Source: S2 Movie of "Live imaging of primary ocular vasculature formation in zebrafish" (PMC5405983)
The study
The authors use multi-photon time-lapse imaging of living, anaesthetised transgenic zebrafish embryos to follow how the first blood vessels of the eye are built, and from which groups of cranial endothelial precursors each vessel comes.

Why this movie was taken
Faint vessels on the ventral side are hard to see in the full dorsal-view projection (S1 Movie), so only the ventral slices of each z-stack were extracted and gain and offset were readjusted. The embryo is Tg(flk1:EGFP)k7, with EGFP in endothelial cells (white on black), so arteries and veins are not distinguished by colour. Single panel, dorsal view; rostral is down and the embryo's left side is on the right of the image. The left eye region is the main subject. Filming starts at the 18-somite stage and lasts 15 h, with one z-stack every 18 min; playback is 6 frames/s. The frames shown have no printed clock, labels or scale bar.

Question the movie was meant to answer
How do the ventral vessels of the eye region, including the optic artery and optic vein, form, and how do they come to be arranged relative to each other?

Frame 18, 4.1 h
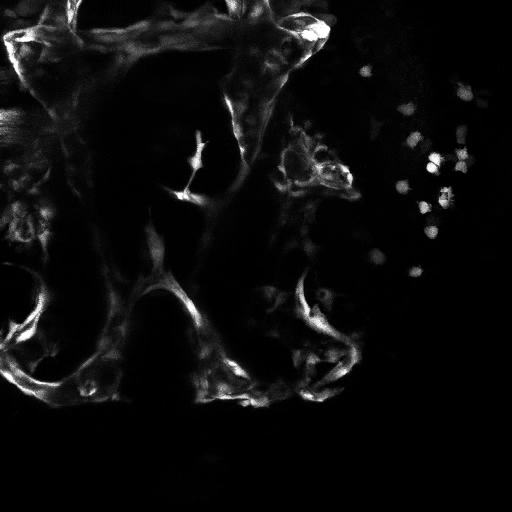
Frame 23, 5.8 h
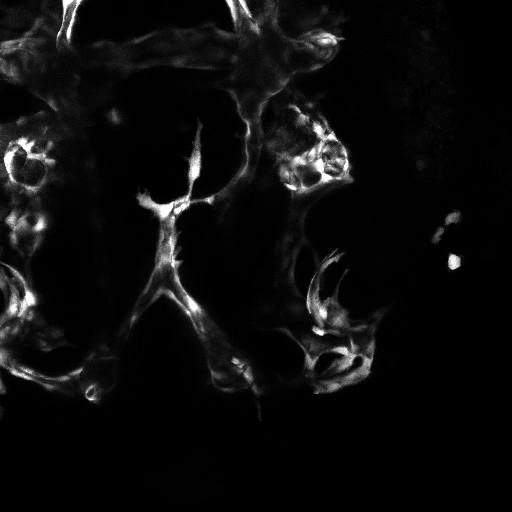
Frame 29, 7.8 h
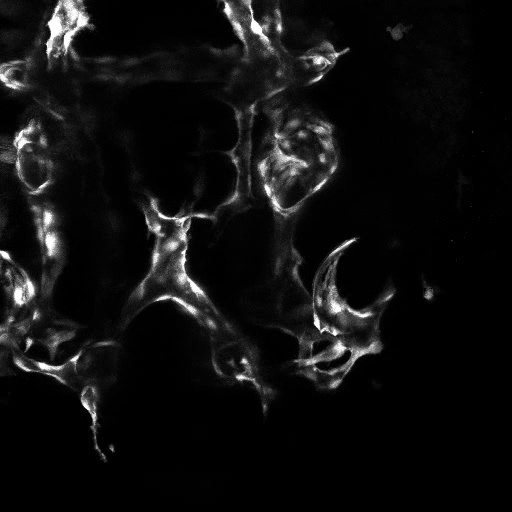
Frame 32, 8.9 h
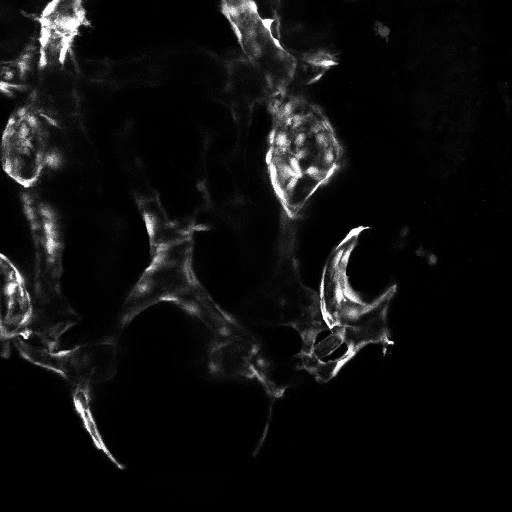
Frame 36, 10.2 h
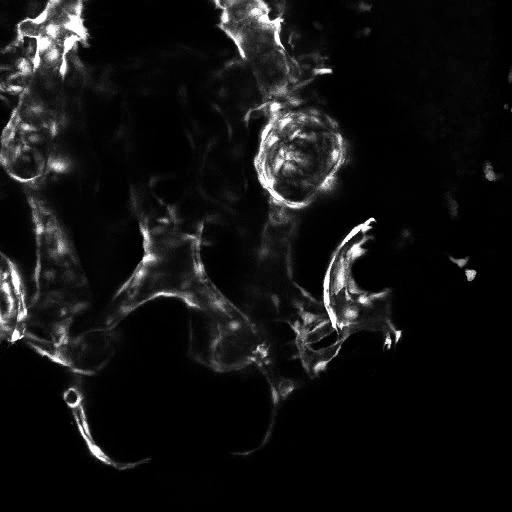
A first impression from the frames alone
The left eye-front arm seems to lose its link to the cluster that made it, then gains medial links later. Seen: until about 4.1 h the left arm is continuous with the left rostral cluster. By 5.1-5.8 h a dark gap separates them, while the right arm keeps a continuous strand to its cluster until about 7.8 h. Later the left arm and crescent are tied medially by the ring strut (8.5-8.9 h) and then by fanning strands that converge near both the channel and the arch limb. Inference: the final arterial feed may be a second, rebuilt connection. The summary infers arterial identity from the arm's original continuity with the cluster. If that link is lost and replaced, origin and final plumbing are separate questions, and rostral-cluster cells could end up drained or fed through other vessels. The link may also have only left the extracted slices.

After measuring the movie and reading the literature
Young eye artery thins; a break is unproven
In one zebrafish embryo the left eye's first artery dims sharply where it meets the cell cluster that made it, but brightened pictures show a faint signal still crossing the gap, so neither a real break nor a rebuilt supply is shown.

The decisive tests, tracing the original z-stacks, lineage marking and perfusion, cannot be run on these movies. What follows is from one embryo.

The optic artery (OA) grows from the rostral arterial cluster (aCAC) into the eye. The first reader thought the left artery lost its root and that later strands were a second connection.

Something real happens in 1 of 1 left arm. In the ventral projection the weakest point between arm and cluster falls from 44-50 grey (frames 16-17) to 15-19 (18-20), 10 (21) and 3-6 (22-31), while the arm stays bright. The right arm stays strong (58.6 or more at frames 22-28), its join judged by eye. Printed times put the apparent gap at about 6.3 h.

Dark on the screen is not absent. On a log scale a line crosses the gap, and its corridor exceeds parallel corridors in 9 of 9 frames, 3.1-6.0 against 0-2.3. Against continuity: the corridors were placed on the ridge, scatter between bright structures is not controlled, the margin is two-fold at frame 30, the ridge jumps near the cluster at frames 22-24, and it is patchy at high gain. Continuity is therefore inferred, not proved.

The full-depth movie fades in parallel at frames 17-21, arguing against the root rising out of the ventral slices. Later veins cover it; loss below the stack or to attenuation is untested. In the one independent embryo, S3, the artery necks but no break is seen (0 of 1), with overlapping vessels.

The later links are mostly not new. The strand in the ring is visible by 5.4-6.3 h. The authors draw it as OA inside an OV plexus and colour the medial stub OA at 5:42, 7:12 and 9:18; the fan at 13:48 is OA plus OV. The text never mentions thinning.

Origin and final plumbing have been separated elsewhere: rostral-cluster photoconversion labels central hyaloid vessels in 10/10, ventral PMBC the peripheral ones in 8/8 (PMC4406013). Arterial identity in the source paper also rests on a flt1 reporter.

Verdict: dimming confirmed in one arm, cause untested; break unproven; rebuilt feed unsupported. Fig 10 and S2 Fig, from other embryos, were not opened.

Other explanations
1. True temporary break, then reconnection: about 15%. For: very low, patchy signal at frames 22-24; lateral tip later brightens (column 294, 16 to 49 over frames 28-29... measured 29 at 28 and 49 at 29). Against: signal above parallel corridors in 9 of 9 frames. 
2. Root left the imaged depth or was attenuated: about 15%. For: deepest region of a dorsal stack. Against upward exit: S1 falls equally, 49, 16, 15, 12, 8 at frames 17-21. Exit below the stack, or attenuation, is untested. 
3. Permanent loss and new supply from venous cells: about 5%. For: OV tissue adjoins the root and the fan approaches the vein. Against: ROC photoconversion labels central hyaloid vessels (PMC4406013); but that shows descent, not the feeding route. 
4. Display alone: the black gap is partly a display effect, but display does not explain the tenfold fall, because the neighbouring arm stays bright and S1 agrees.

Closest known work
Nearest opened: PMC4406013. Left ROC photoconversion at 17 hpf labels CrDI and central hyaloid vessels at 40 hpf (10/10); ventral PMBC labels ventral radial and peripheral hyaloid vessels (8/8). Same: the descent experiment proposed here. Differs: the passages read do not follow the OA root continuously. Left as new: only the one-sided dimming in one embryo, cause unknown. 
PMC7311462 (opened in passages): endothelial migration through the optic fissure, 24-30 hpf; no root break in the passages read. 
Not opened, abstract opening only: PMC3795766, pruning of an eye vessel through a unicellular tube and detachment; PMC4401640 and PMC4401649, vessel regression by cell rearrangement.

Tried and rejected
Late 'recovery' values rejected as evidence of relinking: CrDI and vein enter the window. S1 as a full-depth test after about frame 23: overlying veins saturate. S3 row-maximum neck measure (lowest 105-116 over frames 18-23): vessels overlap, used qualitatively only. Movement and repeated frames: rejected as cause. S6: too late.

